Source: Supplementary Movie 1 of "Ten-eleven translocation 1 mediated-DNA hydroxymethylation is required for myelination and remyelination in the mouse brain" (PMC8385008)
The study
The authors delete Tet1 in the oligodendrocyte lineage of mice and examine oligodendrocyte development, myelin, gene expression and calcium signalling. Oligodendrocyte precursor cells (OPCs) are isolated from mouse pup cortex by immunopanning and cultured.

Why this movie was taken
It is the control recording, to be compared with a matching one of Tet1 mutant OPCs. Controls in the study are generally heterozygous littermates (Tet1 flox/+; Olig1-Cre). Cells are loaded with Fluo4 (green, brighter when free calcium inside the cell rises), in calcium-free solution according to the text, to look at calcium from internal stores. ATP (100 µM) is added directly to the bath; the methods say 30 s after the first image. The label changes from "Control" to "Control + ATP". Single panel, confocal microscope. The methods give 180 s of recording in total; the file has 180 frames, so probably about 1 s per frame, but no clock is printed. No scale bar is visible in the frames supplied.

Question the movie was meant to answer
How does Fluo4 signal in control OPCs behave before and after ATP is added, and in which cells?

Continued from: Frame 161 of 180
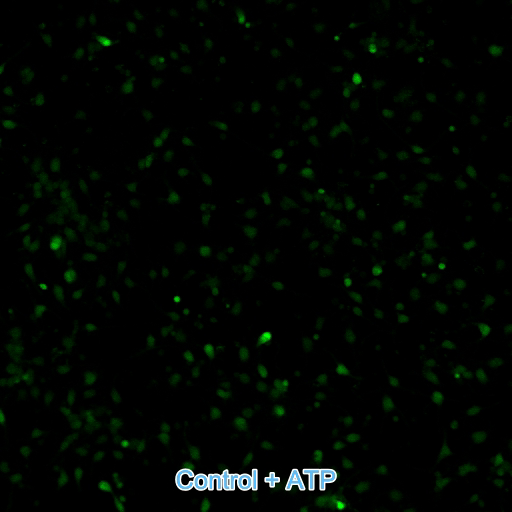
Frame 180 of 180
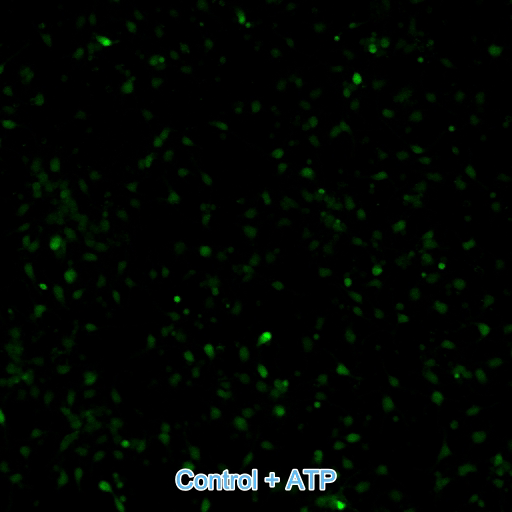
Most OPCs end the recording at rest, with Fluo4 a little below its starting level and flat over these 19 frames. About 150 s after the first responses no second population-wide release has occurred.

A few cells still raise calcium on their own schedule. One body in the upper-right clump becomes brighter, as does part of a small clump toward the upper left that had recently dimmed, and two cells in the lower field that had responded to ATP and returned toward rest rise again by about a third. For these, a second or third release after partial store reloading is the simplest reading, though in the clumps touching cells responding in turn would look similar. A small round body low on the right of centre, which had ignored ATP, doubles in brightness; it could be a failing cell.

Overall, these control OPCs answer ATP with rapid, widespread but staggered release. About three quarters of the measurable bodies respond, typically rising about fourfold, and a typical transient lasts some 19 s at half height. Most then return to rest, and sparse cells release again out of step. In calcium-free solution this points mainly to internal stores. The very few cells that end still strongly raised are exceptions that may reflect weak clearance or damage.

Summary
ATP probably drives Gq-coupled P2Y receptors, IP3 production and calcium release from the ER in these OPCs; SERCA and plasma membrane pumps then clear the cytosol. Times assume about 1 s per frame. Fluo4 was low and steady in nearly all cells through frame 31, although the ATP label was present by frame 27; two cells began to climb at frames 25 and 28. A handful of OPCs rose abruptly at frame 32, half of the responders were up by frame 35, nine in ten by frame 41, and the last by about frame 48. Summed signal peaked near frame 40, almost three times rest, with no lasting plateau. The typical responder had lost half of its rise by frame 55, kept about a tenth at frame 73 and was back at its starting level by frame 92. It ended about 15% below that level. Bodies that never responded lost about 6%, so bleaching explains part of this shortfall; calcium loss into a calcium-free bath may add to it. A minority of cells rose again, some from frame 46 on.

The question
Before ATP, Fluo4 is stable and dim in most OPCs, with a few steadily brighter (frames 1 and 24). After ATP, about three quarters of 334 measurable bodies brighten, typically fourfold, across the whole field. A typical transient lasts about 19 s at half height. Responders include isolated, clustered and spindle-shaped cells. Neighbours are only slightly more synchronous than chance, and no front crosses the field. Compact bodies that were bright at frame 1 mostly do not respond.

The movie answers clearly that control OPCs respond widely and transiently, mostly with one transient and not with repeated oscillations. It answers only partly which cells respond, because no marker separates OPCs from other or dying cells. Calcium-free solution favours internal stores but does not prove their role. In the matching mutant recording the field-wide rise is slower and smaller (about 1.7 times rest, peaking near frame 56), but one field of each, with different bright debris, cannot establish the difference.

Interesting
First, calcium often rises in thin processes before the cell body. In three cells the process had made at least three quarters of its rise at frame 33, when the body had made less than half of its own; among 81 process and body pairs, the process led by more than half a frame in 34 and lagged by that much in one. Faster IP3 build-up in a thin process would explain this. Imaging at ten or more frames per second, with local ATP applied to the process or the body, would test it.

Second, recovery differs greatly between cells. One OPC in the lower centre rises at frame 33, sags, rises again from frame 46 and stays bright to frame 180; only 5 of 246 responders end above half of their peak rise. Weak calcium clearance, persistent signalling or damage could explain it. A viability dye and ATP washout would test this.

Third, late rises come in two kinds. Some cells that answered ATP rise again, out of step, including a spindle-shaped cell at the upper left from about frame 115 to 180; partial store reloading or ATP from neighbours could cause this. Two barely visible bodies that ignored ATP brighten in place around frames 91 to 95 and never recover, which looks more like calcium overload in failing cells. I am sure of the rises but not of the mechanism. An ER calcium sensor, apyrase or P2Y blockers after the first peak, and a viability dye would separate them.

